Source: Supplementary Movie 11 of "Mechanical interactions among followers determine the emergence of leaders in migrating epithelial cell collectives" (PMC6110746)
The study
The authors grow confluent sheets of epithelial cells, mainly MDCK II (dog kidney), inside a confinement, lift it off so that the sheet migrates into free space as in wound healing, and ask how leader cells arise at the margin. They define leader cells as edge cells with a large lamellipodium at the front that move ahead of the others, called followers.

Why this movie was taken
It is a supporting observation on the actin belt, or peripheral actin cable, at the sheet margin and its relation to leader cells. It is a single panel in inverted greyscale, so darker should mean more signal. The signal is actin, probably LifeAct in live MDCK cells as in the paper's other live actin movies, but the caption does not state the cell line, marker or any treatment. Cell-free space is white, at the top. There are 8 frames; the printed clock runs from 00:00 to 01:10, most likely hours:minutes, so about 10 min per frame. No scale bar is given.

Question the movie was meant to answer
How do the actin belt along the margin and the cells at that edge behave over time, and how are the two related?

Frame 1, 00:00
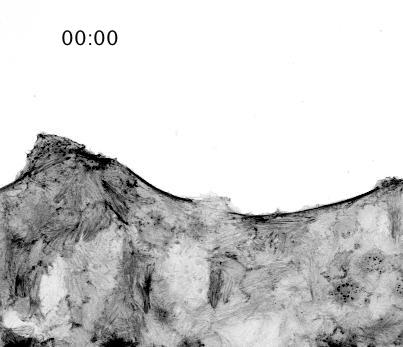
An epithelial sheet is advancing into free space, and its edge cells can organise actin in two competing ways. In a lamellipodium, Arp2/3-branched actin polymerises against the membrane and pushes it forward. In a peripheral belt, contractile actomyosin bundles run parallel to the margin, are joined from cell to cell through cadherin junctions, and pull along the edge. In other epithelia such cables draw wounds closed and restrain protrusion, so the movie asks whether the belt decides which edge cells can lead, or instead reorganises around cells already leading.

The margin is already patterned here. One cell projects ahead with a broad, ruffled, actin-rich front, the form of a leader, and another protrusive site lies at the far end of the bay. Between them the belt forms thin, dense, smoothly concave arcs, the shape expected of a cable under tension pulled between forward anchors, though tension is not measured. Bundles continuing the belt sweep across the base of the leader's protrusion, while stress fibres fan rearward, probably transmitting traction to followers. In the bay the belt is interrupted where a faint, thin protrusion extends past the margin. This may be an incipient leader, but one frame cannot show whether the belt opened before or after protrusion began.

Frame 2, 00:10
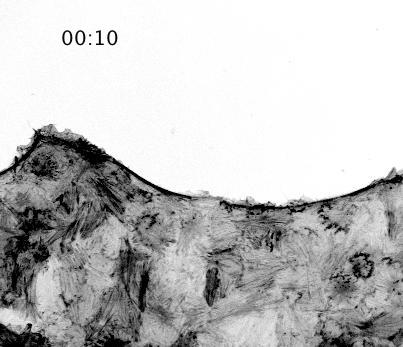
The margin is rebuilding its actin belt around the leader instead of keeping the leader free of it. The leader's broad ruffled front, which extended ahead of the basal bundles, is now bordered by a dense band running up one flank and across its top, with only a narrow, uneven lamellipodial fringe beyond. Branched actin in the former lamellipodium has probably been compacted into contractile bundles, or bundles have assembled along its rear. Behind it, stress fibres look coarser, but the whole image is darker, so a rise in contractility is not established.

The bay floor has moved forward about as far as the leader's tip, so the belt does not stop these cells advancing; small ruffles even protrude past it. The faint protrusion in the bay has hardly advanced while its neighbours drew level, and a thin line now spans most of the gap. That weakens the incipient-leader reading: a break in the belt has not been enough to make a leader so far.

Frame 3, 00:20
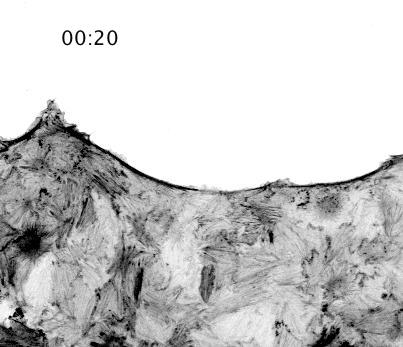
The leader has resumed pushing, and it protrudes through the belt rather than being enclosed by it. The dense band that crossed its top now breaks up at the apex, where a narrow, ruffled actin-rich protrusion extends ahead. On both flanks the belt stays dense and ends beside the protrusion's base, so the capping band noted at 00:10 was transient. Local disassembly of the band, or branched actin growth pushing past it, could explain this; ten-minute sampling cannot order the two.

The thick actin mass on the bay-side flank has thinned to a compact cable, probably by bundling, and the opposite flank now curves inward, consistent with tension toward the tip. The bay advances unevenly: the half away from the leader, densely belted at 00:10, moves nearly as far as the leader itself, while the leader-side half moves only about a quarter as far.

A small ruffled cusp now separates two arcs in that fast half, where the belt was dense before. The older thin stretch still has no leader-like protrusion, so a weak belt alone again fails to predict where cells push out.

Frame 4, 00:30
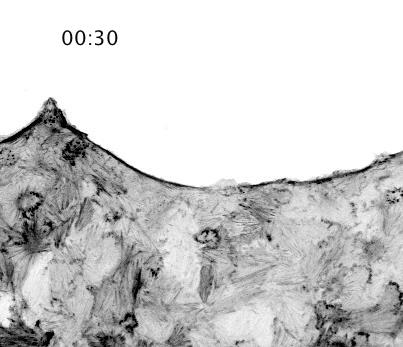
Most of the margin pauses, and where it still advances the pattern fits lamellipodia rather than the bay's belt doing the work. The leader's tip has almost stopped, and its ragged front has drawn into a narrow cone; the belt on both flanks is smoother and runs into the cone's base, consistent with bundling under tension. The dense arc between the leader and the middle of the bay barely moves. The exceptions are the bay's thin stretch and the far end, where the belt is still largely dense, so a dense belt does not in itself fix the edge.

At the thin stretch, a faint, broad lamellipodium now extends beyond the margin, while the small cusp beside it has flattened into the arc. This softens the 00:20 conclusion: a weak belt does not make a leader, but it may permit protrusion, with a delay.

Behind the edge, cells have assembled new clusters and rings of actin puncta, including one just beneath the leader's flank, while a dense aster deeper in the sheet has partly dispersed. These are possibly podosome-like adhesions, but actin alone cannot identify them. They lie in followers too, so they do not mark leader identity.

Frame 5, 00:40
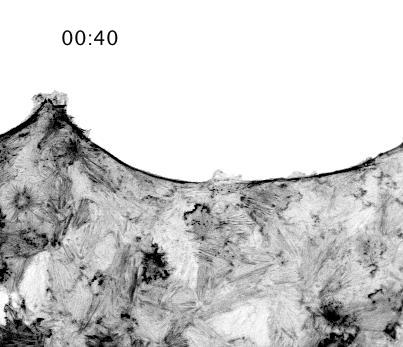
The leader has spread a new lamellipodium without dismantling the belt behind it. A broad, thin, ruffled fringe now fans out beyond the narrow cone, while the flanking cables converge almost at its apex and a short dense bar lies across the fringe's base. Branched actin is probably growing ahead of a contractile base, so the 00:30 cone was a pause, not the end of leader behaviour. The body behind the fringe has gained little ground, the bay floor advances only slightly, and the densely belted flank facing the bay hardly moves.

In the bay, the lamellipodium at the thin stretch of belt has persisted and now reaches clearly beyond the arcs on either side, nearly three times as far as at 00:30. That supports a permissive role for a weak belt and makes this stretch a possible incipient leader, although its protrusion is thin and the cells beneath it have not moved ahead.

The puncta cluster under the leader's flank has given way to a dense focus with fibres running rearward, and a follower's ring has tightened into a rosette with radiating fibres. Such ten-minute turnover suits podosome-like structures, but does not identify them.

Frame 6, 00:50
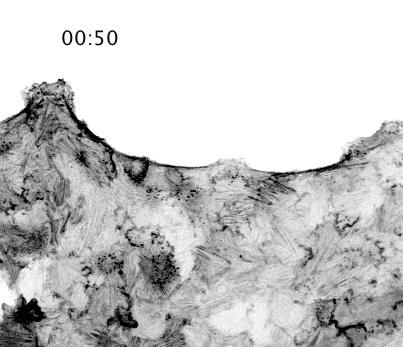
The whole margin surges, and the leader opens its belt at the apex as its lamellipodium consolidates. The flanking cables, which almost met at 00:40, now end apart on either side of a broader base. The bar across that base has broken into short fragments, and the fringe is wider and denser, with actin puncta. Branched growth probably widens the gap, or bundles disassemble first; the interval hides the order. The belted arc between leader and mid-bay advances about as far as the leader's tip, so its belt is compatible with fast advance.

The largest advance is at the far end of the bay. Cells there have replaced much of a dense belt with a ruffled front, leaving a thin bundle along its base. Only a small ruffle preceded this, so protrusion does not require a belt that was already visibly weak.

At the bay's thin stretch the break in the belt is now wider than at any earlier time, and the lamellipodium forms a low, broad cusp between two arcs. Yet it gains little on the arc beside it, so an incipient leader remains only a possibility. Beside the main leader, the belt kinks where a dense actin line runs inward, perhaps a cell–cell junction transmitting tension, and a new actin cup lies next to it.

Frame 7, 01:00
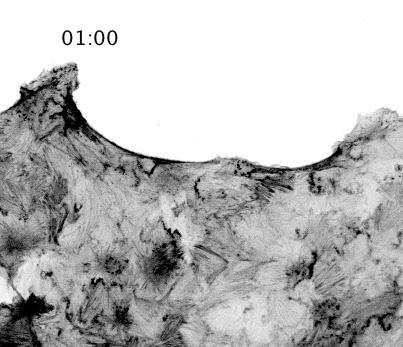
The margin is now polarising into two pushing fronts with a slower, belted bay between them. The leader and the cells at the bay's far end advance about three to four times as far as the bay floor, so the arc deepens without the belt retreating.

The leader's lamellipodium has become a broad, lopsided sheet reaching furthest on its bay side. An uneven dense band has re-formed across much of its base, so the opening at 00:50 was at most temporary: branched actin probably advances while bundles reassemble behind it. Below this, the clumpy bay-side cable has smoothed and thinned, and a thick actin mass has gathered where it meets the leader, probably an anchorage under load, although local actin assembly could also explain it.

The belt's kink and inward line are gone, weakening their reading as a lasting tension-bearing junction; the neighbouring cup has shrunk to a small outline joined to the belt. The bay's thin-stretch cusp has lowered as bundles and puncta gather beneath it and its break in the belt narrows, weakening the incipient-leader reading too.

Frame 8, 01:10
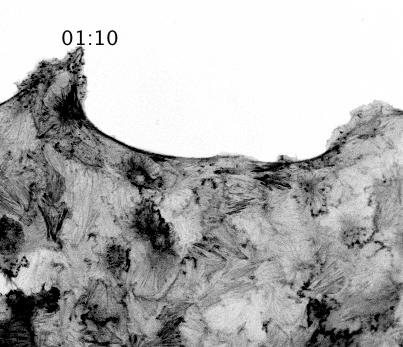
The leader is still outpacing the bay, and the actin mass on its bay side has reorganised as the band under its front disperses. Its tip has narrowed to a point and advances about three times as far as the bay floor. The dense band across its base has largely gone, so it was transient again. The mass at the belt's end, already dense at 01:00, has become a fan of fibres reaching into the front, with a ruffled fringe along that flank. Belt tension may be spreading into the cell there, but new bundle assembly would look similar.

At the bay's far end, the lamellipodium widens toward the bay. The thin-stretch cusp is slightly lower again although the belt there remains weak, arguing against an incipient leader, while a small ruffle appears where the belt had been dense.

Behind the belt, a new actin ring has assembled near the site of the earlier cup, while a V of converging bundles and one rosette persist deeper among followers; the whole image is darker, so no strengthening can be claimed.

Over this movie, belt and protrusion coexist and remodel together. The bay's break in the belt, present in varying width for 70 minutes, never produced a leader, so neither the belt's presence nor its weakness alone predicts who leads.

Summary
The sheet advances by combining two actin systems at its margin. Branched actin probably drives ruffled lamellipodia forward, while a belt, probably contractile actomyosin, links edge cells along smooth concave arcs. At 00:00 one leader already projects from an interrupted belt. A dense band caps its front at 00:10 and breaks at the apex by 00:20. The front narrows to a cone at 00:30 as most of the margin pauses, then spreads a new lamellipodium at 00:40, although the flanking cables nearly meet behind it. The cables end apart at 00:50, a band re-forms across the base at 01:00, and it largely disperses by 01:10, leaving a fan of fibres on the bay side. At the bay's far end, cells replace dense belt with a lamellipodium between 00:40 and 00:50, when the belted bay also surges. Overall the bay floor moves roughly 60% as far as the leader's tip, in bursts, so the arc deepens, mostly after 00:50, without retreating.

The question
This movie answers it partly. It shows clearly that the belt is dynamic and spatially related to protrusion: it stays mostly dense and concave between leaders, ends at their flanks, and repeatedly forms and breaks up beneath the main leader's front (00:10 to 01:10). Belt and advance can coexist, because belted bay cells move far at 00:10–00:20 and 00:40–00:50, though the leader-side arc stalls at 00:20–00:40. A broken or weak belt is not sufficient for leadership: the bay's break is present in varying width throughout and is wide at 00:50, and it carries a lamellipodium from 00:30 on, yet its cusp lowers after 00:50 and that stretch gains no more ground than the rest of the bay. Nor need the belt look weak beforehand, as the far end shows between 00:40 and 00:50. Whether breakage causes or follows leader emergence is unresolved: the main leader exists from the start, sampling is ten minutes, and tension is unmeasured.

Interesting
First, the margin advances well ahead of the actin deeper in the sheet: measured against specks on the substrate, bundles far behind the edge move less than a tenth as far as the bay floor from 00:00 to 00:50. Front cells may spread and stretch before followers move. The measurement is fairly certain, but basal bundles anchored to the substrate could stay still while cell bodies move; tracking labelled nuclei and junctions would test it.

Second, the leader's actin becomes asymmetric, with a dense mass where the bay-side belt enters it at 01:00 that becomes a fan at 01:10. Unequal belt tension may build an anchorage and bias protrusion toward the bay. The asymmetry is clear, but the cause is a guess; laser-cutting one flank while imaging myosin and paxillin, with traction force microscopy, would test it.

Third, followers and edge cells form puncta, rings and rosettes throughout, many changing within ten to twenty minutes (00:40, 00:50, 01:10). They could be podosome-like adhesions that remodel matrix, or dorsal ruffles or apical actin. Their presence is fairly certain, their identity is not; cortactin, Tks5 and vinculin labelling, z-stacks and matrix-degradation assays would distinguish these.

